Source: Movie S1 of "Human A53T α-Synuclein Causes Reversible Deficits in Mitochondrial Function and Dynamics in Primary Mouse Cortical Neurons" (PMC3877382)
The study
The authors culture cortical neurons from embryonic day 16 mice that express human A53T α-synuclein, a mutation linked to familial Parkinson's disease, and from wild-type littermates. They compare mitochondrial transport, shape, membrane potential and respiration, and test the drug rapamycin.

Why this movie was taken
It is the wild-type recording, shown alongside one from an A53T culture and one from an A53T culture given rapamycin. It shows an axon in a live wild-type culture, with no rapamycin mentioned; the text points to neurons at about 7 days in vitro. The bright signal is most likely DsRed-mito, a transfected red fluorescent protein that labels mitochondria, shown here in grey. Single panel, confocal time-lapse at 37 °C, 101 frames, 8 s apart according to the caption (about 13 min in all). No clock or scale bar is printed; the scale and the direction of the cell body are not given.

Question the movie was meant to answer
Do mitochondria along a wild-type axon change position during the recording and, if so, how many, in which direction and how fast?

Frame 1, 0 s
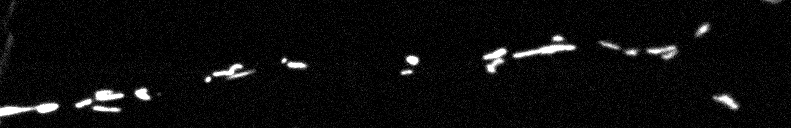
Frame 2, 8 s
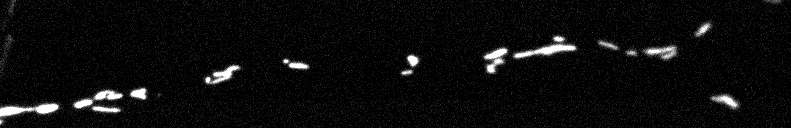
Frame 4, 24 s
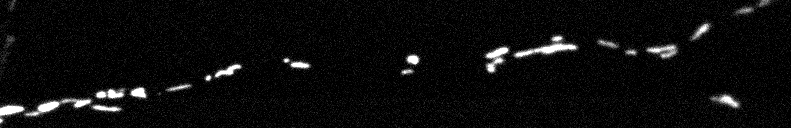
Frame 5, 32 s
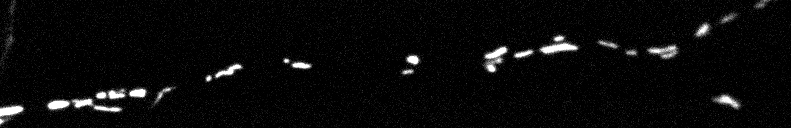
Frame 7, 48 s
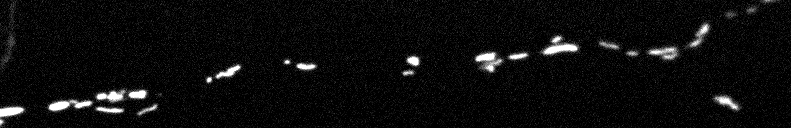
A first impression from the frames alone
Traffic in both directions seems to use one side of the row while bright parked mitochondria sit on the other. Seen: several small runners pass beneath parked bodies in both directions (for example about 160, 224, 704 and 776-784 s) and cross the empty stretch slightly below the line of the bright parked organelles. At least one runner approaches the small pair nearer the upper line (408 s), so the separation is incomplete. Inference: transport microtubules may be bundled apart from the docking region. Alternatively, two fasciculated neurites may be present, one mostly parked and one carrying traffic, which would change any motile fraction counted for a single axon.

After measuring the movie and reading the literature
Moving mitochondria pass below two parked ones
In one wild-type recording, every measurable passage of a moving mitochondrion went below the two big parked ones in the middle of the row, but this sidedness does not hold along the row or in the other two movies, and several neurite strands or branches meet there, so separate traffic and parking lanes in one axon are not shown.

The tests that would settle the cause, a cell fill and a microtubule label in the same field, cannot be run. What follows is position only, from one wild-type movie.

Mitochondria in axons are either parked or moving. The reader thought traffic used one side of the row. Near the empty stretch this is right. I followed seven small runners, four rightward and three leftward. With the parked bodies subtracted, 12 of 12 measurable passages lie below the centre of the two large upper bodies: 5 of 5 at x~295 and 7 of 7 at x~413. Drift is under 2 px. Two of those seven (L1, L2 at x~413) are only 3-6 px below. Runners directly over a bright body could be missed.

The wider claim fails. Over ten parked bodies in the row, five offsets are positive and five negative (p=0.23). One parked body, at (408,71), lies on the traffic line. Two of seven runners arrive along the upper parked line and dip to the lower one near x~413. A piece of the parked group at x~280 moves along the upper line. Neither of the two other movies shows a side (6 bodies, p=0.69; 7 bodies, p=0.38). Separation by direction is not established (n=7, p=0.23).

The row is not a single thread. At x~100-155 it opens into two arms, each with parked mitochondria, and a long mitochondrion turns into the lower one. A strand joins from above at x~540. A dot approaches from an off-row body at lower right and probably reappears at (515,77). One of four rightward runners seems to leave the row downward at x~515; that link crosses 8 s gaps. I therefore favour several strands or branches (about 50%), with ordinary passing around bulky parked organelles close behind (about 37%), because no second strand is visible at x~295, where passage is clearly below. A separate transport bundle in one axon is left at about 9%, and lower still as a new finding.

The paper's passages I read and its transport figures (Figs 1, 2, 6, S2) do not report lateral position; Fig 3A shows a fork and apparently parallel strands in a wild-type culture. Its five-pixel kymograph line, if drawn along the parked bodies at this scale, would hold only 7 of 64 runner detections; how it was drawn is unknown. Passing stationary mitochondria is known from single zebrafish axons (PMC6579510), and side-stepping from vesicles (PMC5482975). The remaining value is a caution: a motile fraction from this field may pool strands.

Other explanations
1. Ordinary passing within one neurite (about 37%): runners skirt bulky parked mitochondria held to one side or in a varicosity. For: 12 of 12 passages are beside, not through, the upper bodies; side is inconsistent elsewhere. Against: it does not explain the extra strands, which are seen elsewhere in the field. Both may act together.

2. A transport bundle separated from a docking zone in one axon (about 9%). For: the same side in 12 of 12 passages at two bodies about 118 px apart. Against: 5 of 10 bodies have zero-or-negative offset, one parked body lies on the traffic line, 2 of 7 runners use the parked line, a fragment moves on the upper line, and 0 of 2 other movies agree.

3. Artefact (about 4%): drift is too small; blooming would not move centroids by 6-9 px, but it can hide runners passing directly over a bright body, so the 12 of 12 count is biased towards runners passing clear of it. Runners above would still have been detected.

4. Direction-specific lanes: only at x 430-460, p=0.23, n=7; unproven, and also expected from two strands.

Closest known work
PMC6579510 (opened at keyword passages), nearest: moving mitochondria pass stationary ones in single zebrafish axons in vivo; stationary ones act as roadblocks that favour slow movement (anterograde), and movement between microtubule tracks is discussed. Same: passing and slowing or pausing near parked mitochondria. Differs: single labelled axon, nanometre tracking; no fixed side of traffic in the passages read.
PMC5482975 (opened at keyword passages): about 26% of endolysosome sub-trajectories move off-axis around a microtubule, by roughly 80 nm, helping to pass obstacles. Same idea of side-stepping; different cargo and a much finer scale, in cells rather than this axon preparation.
Abstract openings only: PMC4705540 (distribution of moving and stationary mitochondria), PMC4930613 (syntaphilin/DISC1 anchoring).
Left as new: only the same-side passage at two bodies in one movie, which has ordinary explanations.

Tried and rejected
Drift as cause. Row-wide offset test, no consistent side. Direction lanes, p=0.23. Polynomial traffic fit outside its data range: not used. First S3 comparison in a check had a zero noise estimate: discarded and replaced by; the S2 result is likewise taken from a check (a check gave p=0.94). Automatic row tests include shape changes of parked bodies, and the row midline follows the signal itself, so a null there is weak; at the visible case (x 413, 295) the same test did return +9.6 and +3.4 px. Pixel size is unknown, so no micrometre values.

